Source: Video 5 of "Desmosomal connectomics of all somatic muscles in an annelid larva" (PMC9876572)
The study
The authors use whole-body electron microscopy of a 3-day-old larva of the marine annelid Platynereis dumerilii to map all muscle cells and the desmosomes (adhesive junctions) joining them to other cells, and film live larvae to relate this anatomy to movement.

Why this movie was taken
Each of the six parapodia (paired appendages on three trunk segments) has a dorsal and a ventral lobe, each holding one acicula, an internal chitin rod to which muscles attach; there are 12 in all. Live 4-day-old larvae were filmed at high speed in transmitted light (DIC); there is no fluorescent marker. Coloured dots are positions predicted by a trained neural network (DeepLabCut): a proximal and a more distal point on each acicula, joined by a short black line. The long black line joins the end of the pharynx to the proctodeum (posterior gut) and serves as the body axis. Dot colours only tell tracked points apart. Single panel; a crawling sequence comes first, a startling larva at the end. No clock or scale bar is visible in the frames supplied; frame rate is not stated.

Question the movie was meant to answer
How do the aciculae move, relative to the body axis and to each other, during crawling and startle?

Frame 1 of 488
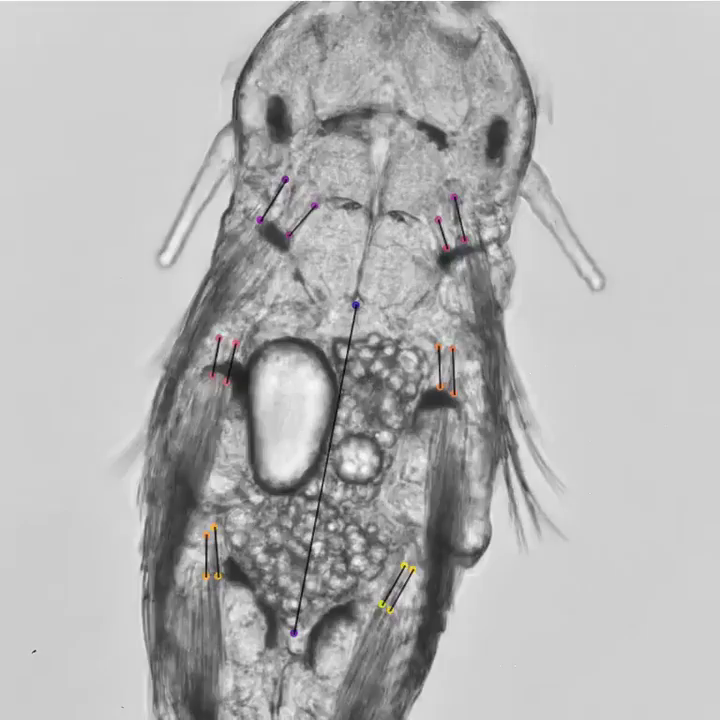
This is a Platynereis larva: a head with pigmented eyes and a pair of slender appendages, jaws forming in the pharynx, and a trunk whose midgut still holds yolk and oil droplets. Along the trunk, three pairs of parapodia carry bundles of stiff chaetae. Each parapodial lobe is built around one acicula, a chitin rod that works as an internal skeleton. Muscles joined by desmosomes to cells around the rod can tilt, protract or retract it, and so move the lobe and its chaetae. In crawling annelids, the left and right parapodia of a segment usually step out of phase, while startle recruits them together. Tracking all 12 aciculae against the pharynx-proctodeum axis should show how far each rod swings and how well the two in a parapodium move together.

Here most aciculae lie lengthwise and the chaetae are swept back along the flanks, so the parapodia look largely folded rather than spread. The posture is not symmetric: the gut axis is oblique to the head midline, suggesting a slight trunk bend; the rear pair of parapodia hold their aciculae at different angles, and one flank's chaetae fan free of the body. This could be one phase of a step or a resting pose; a single frame cannot say which.

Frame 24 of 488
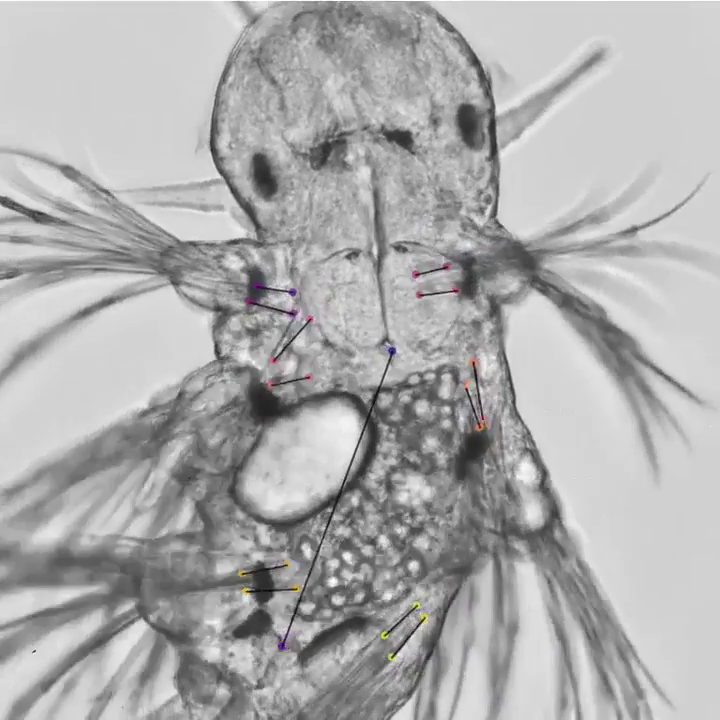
The larva leaves rest and starts to move, so the earlier folded pose was probably rest, not mid-step: it barely changes at first. One front parapodium then swings out, its two aciculae turning from backward-pointing to nearly perpendicular to the gut axis. Its partner follows a few frames later, so the pair is recruited in sequence. On the leading side, the second and third parapodia unfold next. Across the body, their counterparts' aciculae stay backward-pointing, although their chaetae fan out, which suggests acicular rotation and chaetal spreading can be partly separate.

Acicular muscles probably pull on the rods through their desmosomal attachments, levering the lobes outward. The trunk also shortens on the leading flank, its parapodia drawing closer together, while the oil droplet tilts and deforms; unilateral longitudinal muscle contraction would explain this. The leading second parapodium's rods diverge, perhaps through independent lobe control or a tracking error. The head appendages swing forward too. This staggered, one-sided start looks more like crawling than startle.

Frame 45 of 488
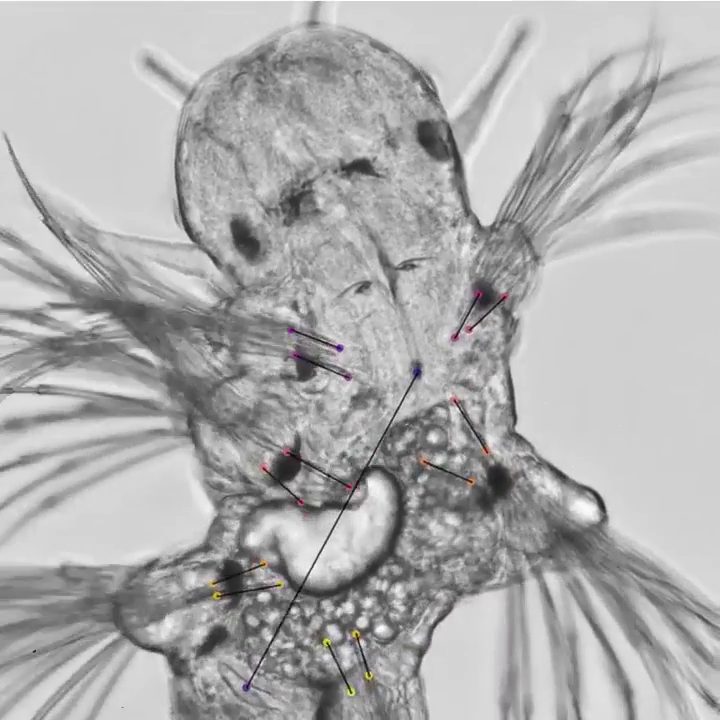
The larva is now stepping: each parapodium reaches or pushes in turn, and the two flanks are out of step. On the leading flank, the third parapodium swings its aciculae forward, then reverses and sweeps its chaetae back, probably the push. The second tips from backward-pointing to roughly perpendicular or slightly forward, so the rear limb leads the one ahead, fitting the tail-to-head wave known in nereid crawling. Across the body, the front parapodium bundles its chaetae and reaches beside the head. The two behind it unfold as well: their rods turn from backward-pointing to roughly 80-130° from the head end, drawn in toward the gut, while their chaetae fan outward and back.

The head turns toward the leading flank, and its second and third parapodia draw together, squeezing the oil droplet into a kidney shape. Longitudinal and acicular muscles are probably contracting together. This bend exaggerates the front aciculae's forward angle against the straight gut axis.

The leading second pair's rods realign, while the opposite second pair's splay by 30-50° over many frames; independent lobe control is plausible, though tracking error remains possible.

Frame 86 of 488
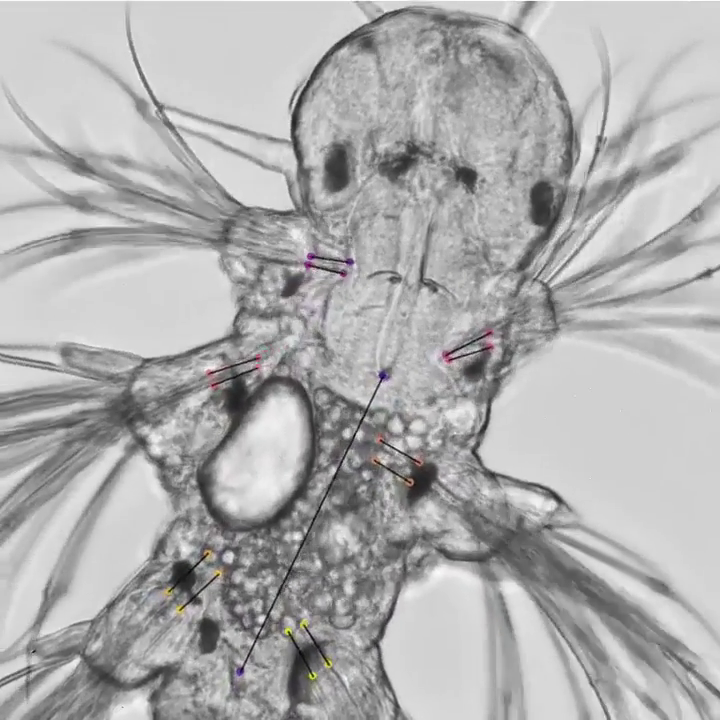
The leading flank passes from reach to push as a wave running toward the head, which strengthens the tail-to-head reading. Its third parapodium completes its backward sweep first. The second then rotates from forward-pointing through perpendicular to backward, while the front one tilts further forward and only late swings outward. Across the body, the front parapodium leaves its reach alongside the head and opens outward, probably starting its own push. The two behind it mostly hold, with rods drawn in and roughly perpendicular (the third's about 120° from the head end) and chaetae trailing outward and back, as if waiting to push.

The trunk bend unwinds at the same time: the head straightens, the leading front and second parapodia move apart, and the squeezed oil droplet rounds, then elongates lengthwise. Longitudinal muscles there are probably relaxing as opposing ones contract, adding to each stroke.

The opposite second pair's rods become nearly parallel, so their splay was temporary, though it lasted about 50 frames. Mid-interval, a leading front rod's marker meets the second pair's base, probably a tracking error.

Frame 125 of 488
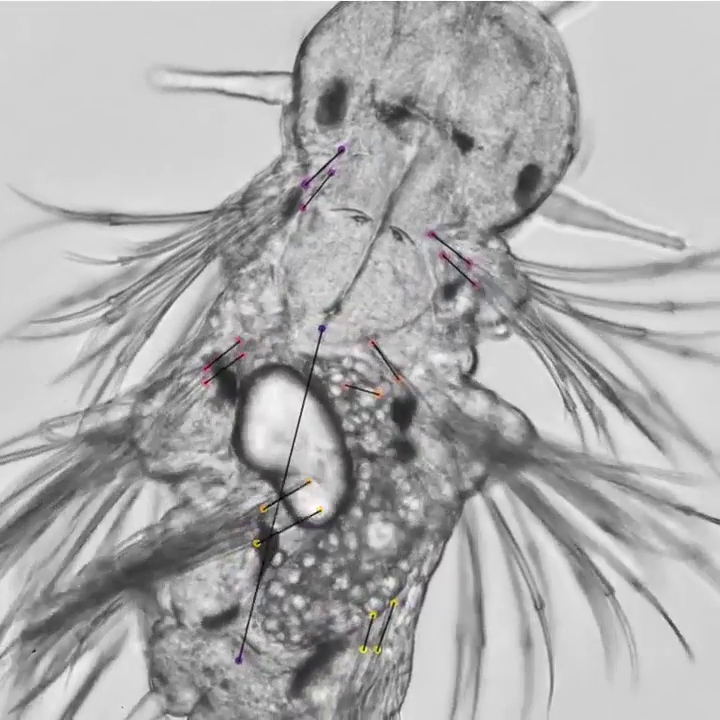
The larva completes the front pair's pushes and starts a new step behind them. The leading front parapodium sweeps its aciculae and chaetae back first; its partner follows from forward-pointing through perpendicular to backward, a lag rather than strict alternation. The opposite flank's two rear limbs, held outward until now, then push too: the second gathers its chaetae against the flank, and about 10 frames later the third's rods leave the midgut for the flank and turn nearly parallel to the trunk. This flank's first strokes therefore do not run from the rear. The head advances meanwhile, as expected if the pushes deliver thrust.

Late in the interval, the leading third parapodium draws its chaetae into a tight bundle and swings its aciculae outward and forward; the second only begins to turn out, again fitting a rear-to-front wave on that flank. The opposite second swings its chaetae out at about the same time as the leading third, so diagonal limbs appear to be recruited together. Bundling probably reduces drag during recovery.

The leading second and third converge, probably through one-sided longitudinal contraction, and the limb base indents the oil droplet. The opposite second pair's rods splay again as the limb swings, but tracking may be at fault.

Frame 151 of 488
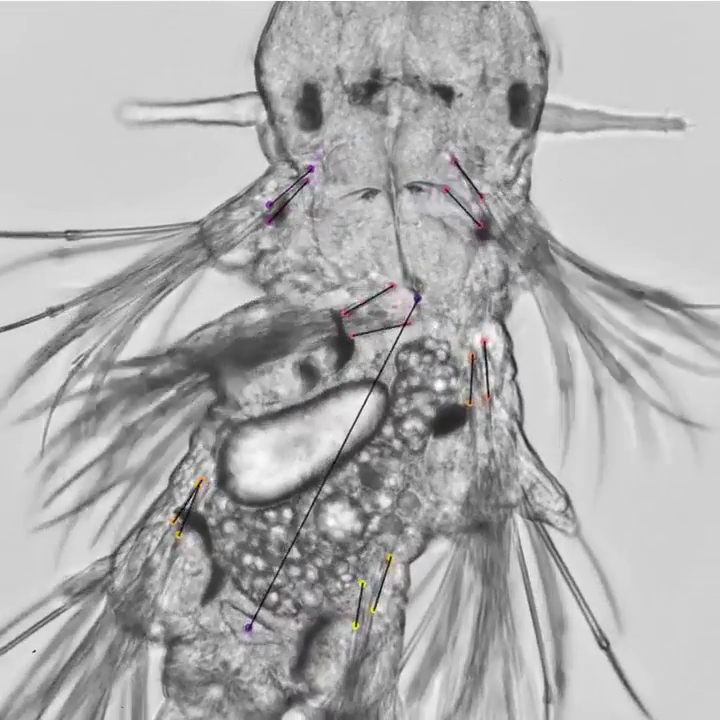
The rear-to-front wave advances by one segment. The leading third parapodium finishes its recovery, with its aciculae turning roughly perpendicular to the gut axis, then sweeps back fast late in the interval. As it reverses, the second bundles its chaetae and starts to recover.

The rods also translate. The third's inner tips start near the midline, cross the gut axis briefly and end at the flank as the limb pushes, while the second's move inward almost to the pharynx end. Acicular muscles therefore probably retract each rod for recovery and protract it for the stroke, keeping chaetae clear of the substrate and then planting them.

Across the body, the second parapodium sweeps back just before the leading third, supporting diagonal coupling. Its rods quickly realign, so their splay was again brief.

Flank shortening shifts forward too: on the leading side the second and third limbs separate while the front and second converge. The head straightens, and the oil droplet rounds, then stretches obliquely behind the retracting second limb. Longitudinal contraction probably travels with the limb wave.

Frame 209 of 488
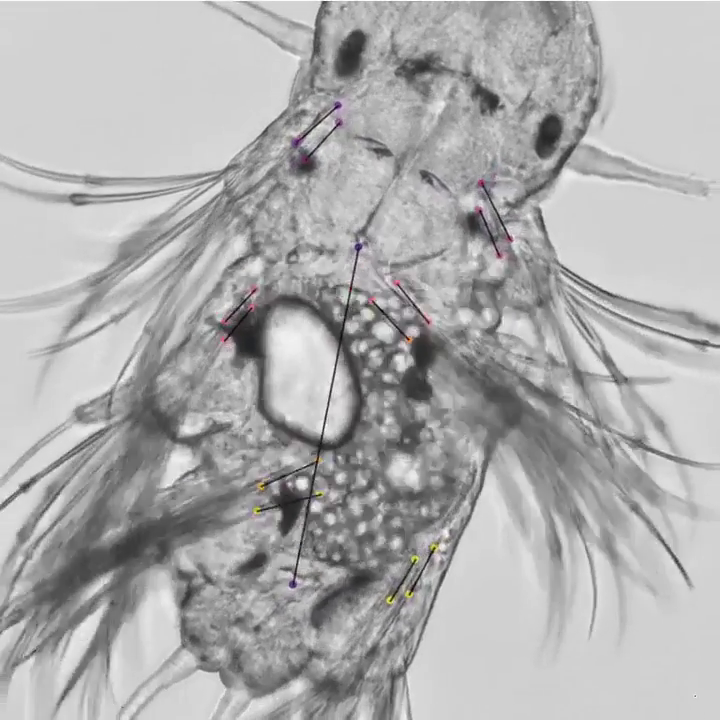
The larva completes one step cycle and starts the next. On the leading flank, the rear-to-front wave finishes: the second parapodium turns past perpendicular and sweeps back fast, while the front one bundles its chaetae, draws its rods inward, reaches, then pushes.

The opposite flank then runs the same sequence. Its third parapodium retracts until its rods cross the gut axis, one of them completely, and pushes back out, then the second bundles and swings outward. As it does, the leading third retracts again, repeating the diagonal pairing about 80-90 frames after its last recovery. The two third parapodia therefore recover about half a cycle apart. The opposite front limb stays swept back while its partner recovers, so the front pair alternates more clearly than its earlier lag suggested.

The trunk bend reverses with the wave: the opposite second and third limbs converge first, then its front and second, while the leading flank lengthens and the oil droplet stretches along it. Longitudinal contraction has probably switched sides, possibly through central circuits coordinating limb and trunk muscles.

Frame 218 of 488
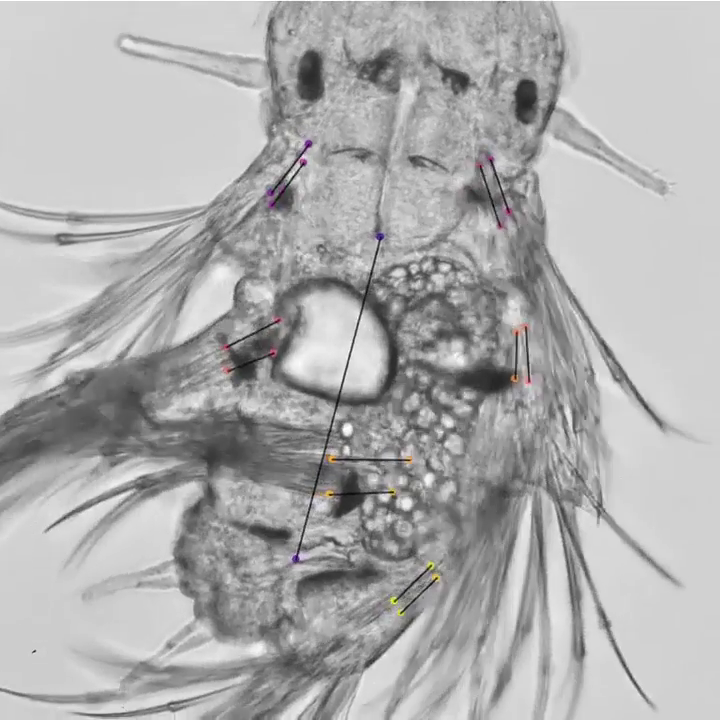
The diagonal pair splits into opposite phases: the opposite second parapodium delivers its push while the leading third is still in recovery. The opposite second's rods leave the midgut beside the pharynx end, reach the flank and turn nearly parallel to the trunk, carrying the chaetae from an outward fan to a backward sweep. Most of this happens early and then slows. The diagonal limbs are therefore coupled with an offset, the second reversing first, as in the previous cycle.

The leading third retracts so far that its rods cross the gut axis, turning closer to perpendicular while the chaetae stay bundled. The leading second then starts its own recovery, bundling its chaetae and drawing its rods in against the oil droplet, which indents. Recoveries of neighbouring limbs thus overlap within the wave.

The head straightens as the opposite front and second limbs separate, so longitudinal contraction there is probably relaxing. Yolk-filled midgut spreads into the space left by the pushing limb: this soft gut yields to rods that travel deep into the body.

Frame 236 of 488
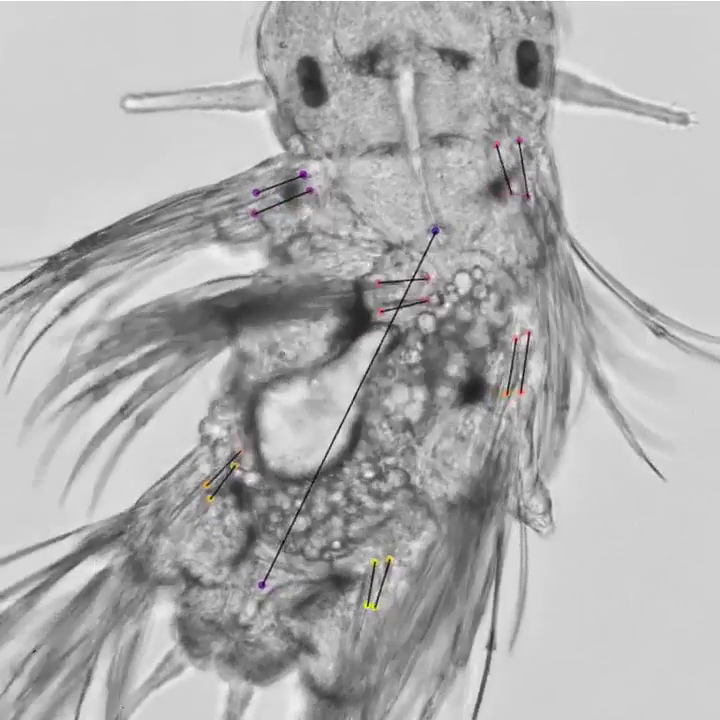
The leading flank hands the step from its third parapodium to its second. After little change at first, the third pushes: its rods leave the midline, reach the flank by the end of the interval and turn from perpendicular to backward-pointing, while its bundled chaetae open into a fan. The second completes its recovery meanwhile, first tilting its rods and then drawing them inward until they cross the gut axis roughly perpendicular. Neighbouring recoveries therefore overlap only briefly before the limbs move in opposition, perhaps so that one limb pushes while the next resets. The front limb also begins turning outward, continuing the wave toward the head.

The second and third limbs separate and the gut axis lengthens, so longitudinal muscles between them are probably relaxing. The retracting second limb displaces the oil droplet backward into space vacated by the third; the droplet narrows, then bulges behind the limb.

The opposite second stays swept back. The second pair's temporary splay coincides with missing markers, so it is weak evidence for independent lobe control.

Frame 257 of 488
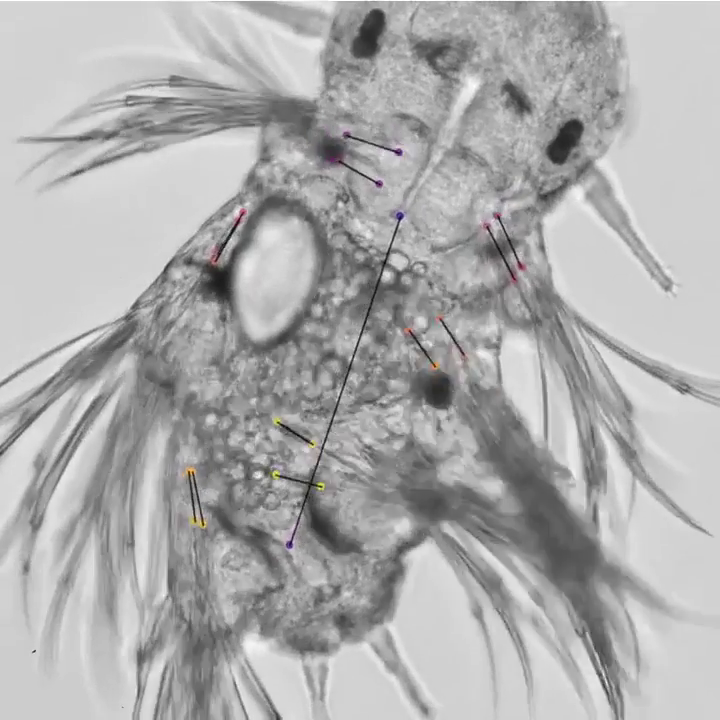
The step reaches the front of the leading flank while a new wave starts at the rear of the opposite flank. The leading second parapodium pushes: its rods hold near the gut axis at first, then swing rapidly to the flank, turning from perpendicular to backward-pointing as the chaetae fan. The front limb then recovers, drawing its rods in beside the pharynx, tilting them forward and bundling its chaetae.

The opposite third begins retracting before the leading second pushes, and its rods cross the gut axis near mid-interval. Late on, the opposite second bundles its chaetae and draws its rods inward. Diagonal limbs are again offset, now with the sides exchanged, consistent with mirrored circuits coupled across the body.

The trunk bend follows: the head turns toward the opposite flank, whose front and second limbs converge, probably through longitudinal contraction there. Freed from the retracted leading second limb, the oil droplet moves forward and becomes a smooth oval, again showing how passively the gut yields.

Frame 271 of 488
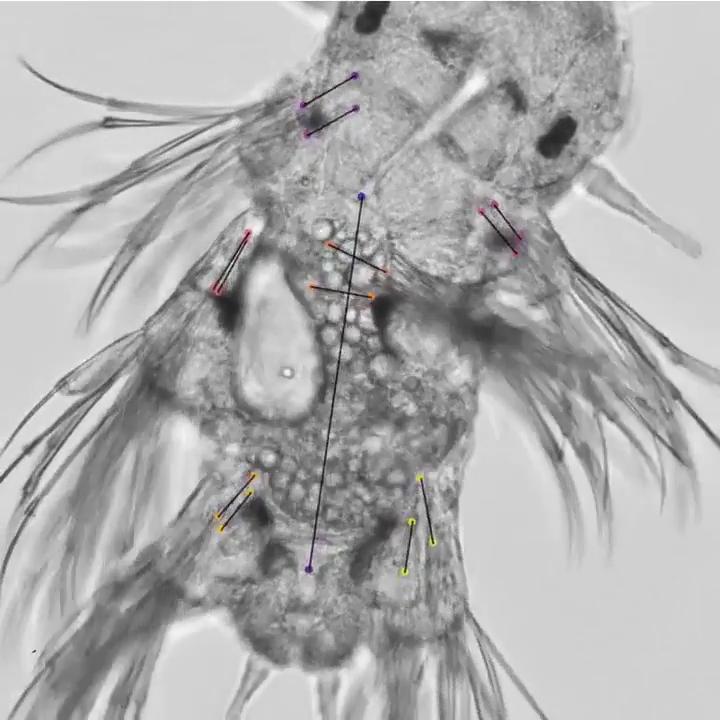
The opposite flank hands the step from its third parapodium to its second, mirroring the earlier exchange on the leading flank. The third's rods start across the gut axis, shoot quickly to the flank, then slowly turn nearly parallel to the trunk as the chaetae sweep back. The second meanwhile retracts until its rods cross the axis, roughly perpendicular, and its bundled chaetae swing outward. Acicular protractors and retractors are probably active in opposite phases in these neighbouring limbs.

The leading front parapodium turns from forward- to slightly backward-pointing and fans its chaetae, beginning its push. The leading third starts drawing its rods inward and bundling its chaetae late on, trailing the opposite second: the diagonal offset persists into another cycle.

The opposite front and second limbs converge as second and third separate, so longitudinal contraction has probably moved forward. The gut axis straightens and lengthens, and the oil droplet stretches backward. The opposite third's rods diverge gradually after the push, with both tracked, modestly favouring independent lobe control, although rod tilt out of focus could contribute.

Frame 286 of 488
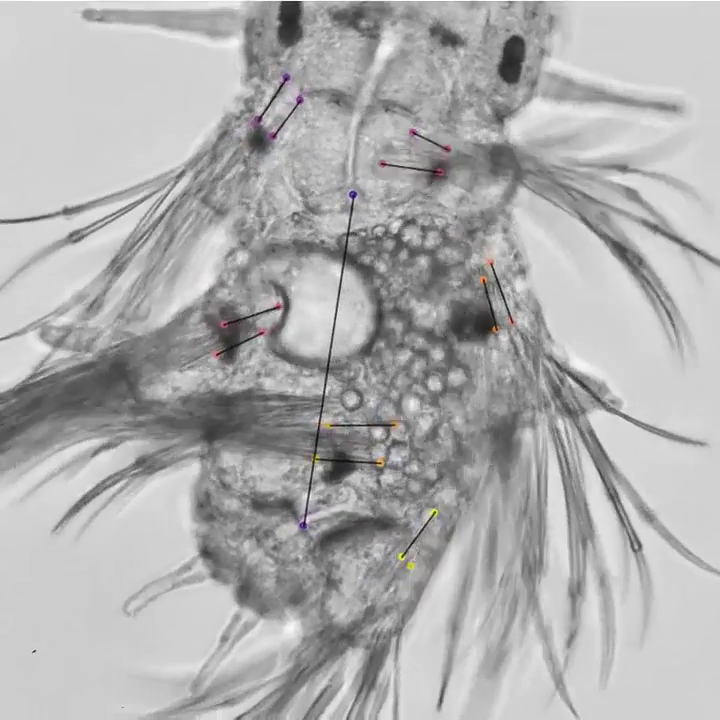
The opposite flank passes its step from second to front parapodium while the leading flank starts a new recovery at its rear. The opposite second's rods hold across the gut axis briefly, shoot to the flank around mid-interval, then turn backward as the chaetae fan. Only as that push slows does the front limb draw its rods in beside the pharynx, nearly perpendicular, and bundle its chaetae.

The leading third retracts until its rods cross the axis, and the second begins turning and moving inward before the third reverses. The opposite second again pushes while its diagonal partner is still retracting, so this offset recurs. The leading front limb finishes its backward sweep as its partner recovers.

The leading second and third converge, the gut axis shortens and the rear trunk curls toward them, probably through longitudinal contraction on that flank. The head straightens; the oil droplet rounds, then dents against the retracting second's rods.

The opposite third's rods quickly realign, weakening the earlier case for independent lobe control.

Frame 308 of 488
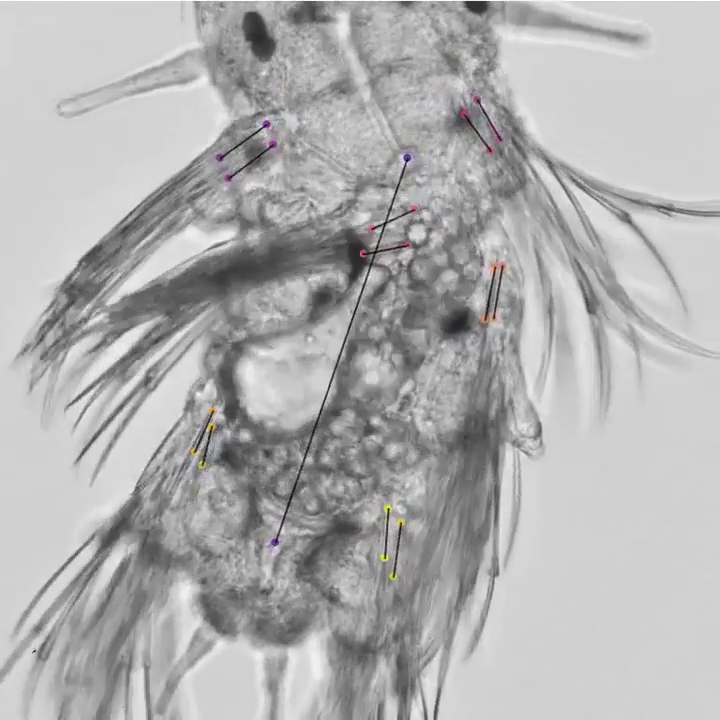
The leading flank passes the step from third to second parapodium, repeating the earlier exchange, while the opposite front limb finishes its flank's wave. The leading third's rods hold across the gut axis at first, shoot to the flank mid-interval, then turn backward more slowly as the chaetae fan. The opposite front limb moves at nearly the same time: its rods leave the pharynx side, reach the flank and point backward. This near-coincidence suggests that circuits time limbs two segments apart across the body, so thrust comes from both sides.

The leading second tilts its rods, then draws them inward until they cross the axis just behind the pharynx end; their brief misalignment on the way is probably poor tracking through the chaetal bundle. The leading front starts turning outward and bundling its chaetae as its partner's push ends, so the front pair still alternates.

The gut axis lengthens as the leading second and third separate, while the head turns toward that flank and its front and second limbs converge, probably because longitudinal contraction moves forward. The second limb squeezes the oil droplet backward into space vacated by the third.

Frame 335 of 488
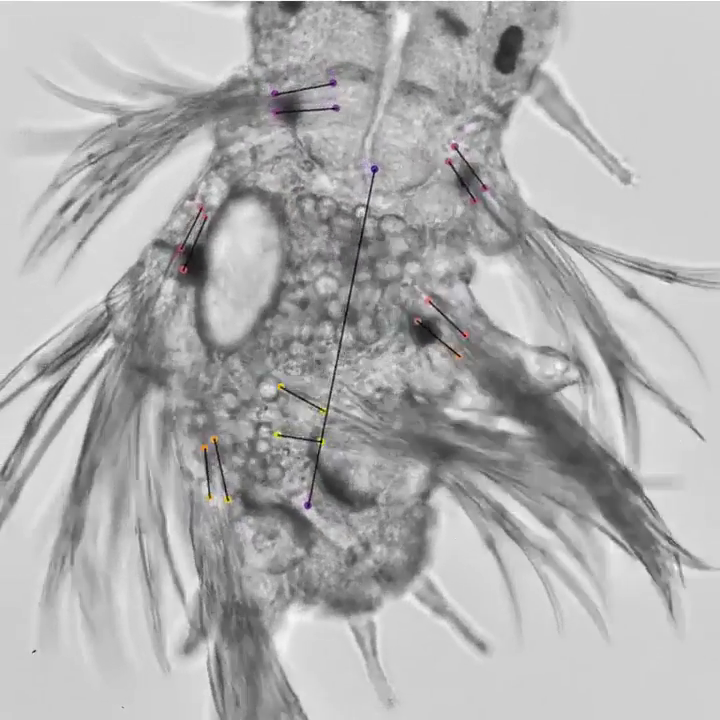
The larva carries the step to the front of the leading flank and starts a new wave at the opposite rear, repeating a pattern seen roughly 75 frames earlier. Successive recoveries of one limb have been about 65-90 frames apart, so the rhythm is regular but not fixed; it is probably central. The opposite third parapodium begins retracting first. Its rods sweep forward and inward, cross the gut axis by mid-interval and hold there near-perpendicular. The leading second then releases: its rods shoot to the flank and turn backward as the chaetae fan. The leading front follows, drawing its rods in beside the pharynx while its partner stays swept back.

The opposite second starts tilting outward and bundling its chaetae while the third is still held, so neighbouring recoveries overlap again.

The gut axis shortens and the head turns toward the opposite flank, whose second and third limbs converge, probably through longitudinal contraction there. The oil droplet moves forward and relaxes into an oval. The held third's rods end somewhat splayed, perhaps through independent lobe control, rod tilt or tracking error.

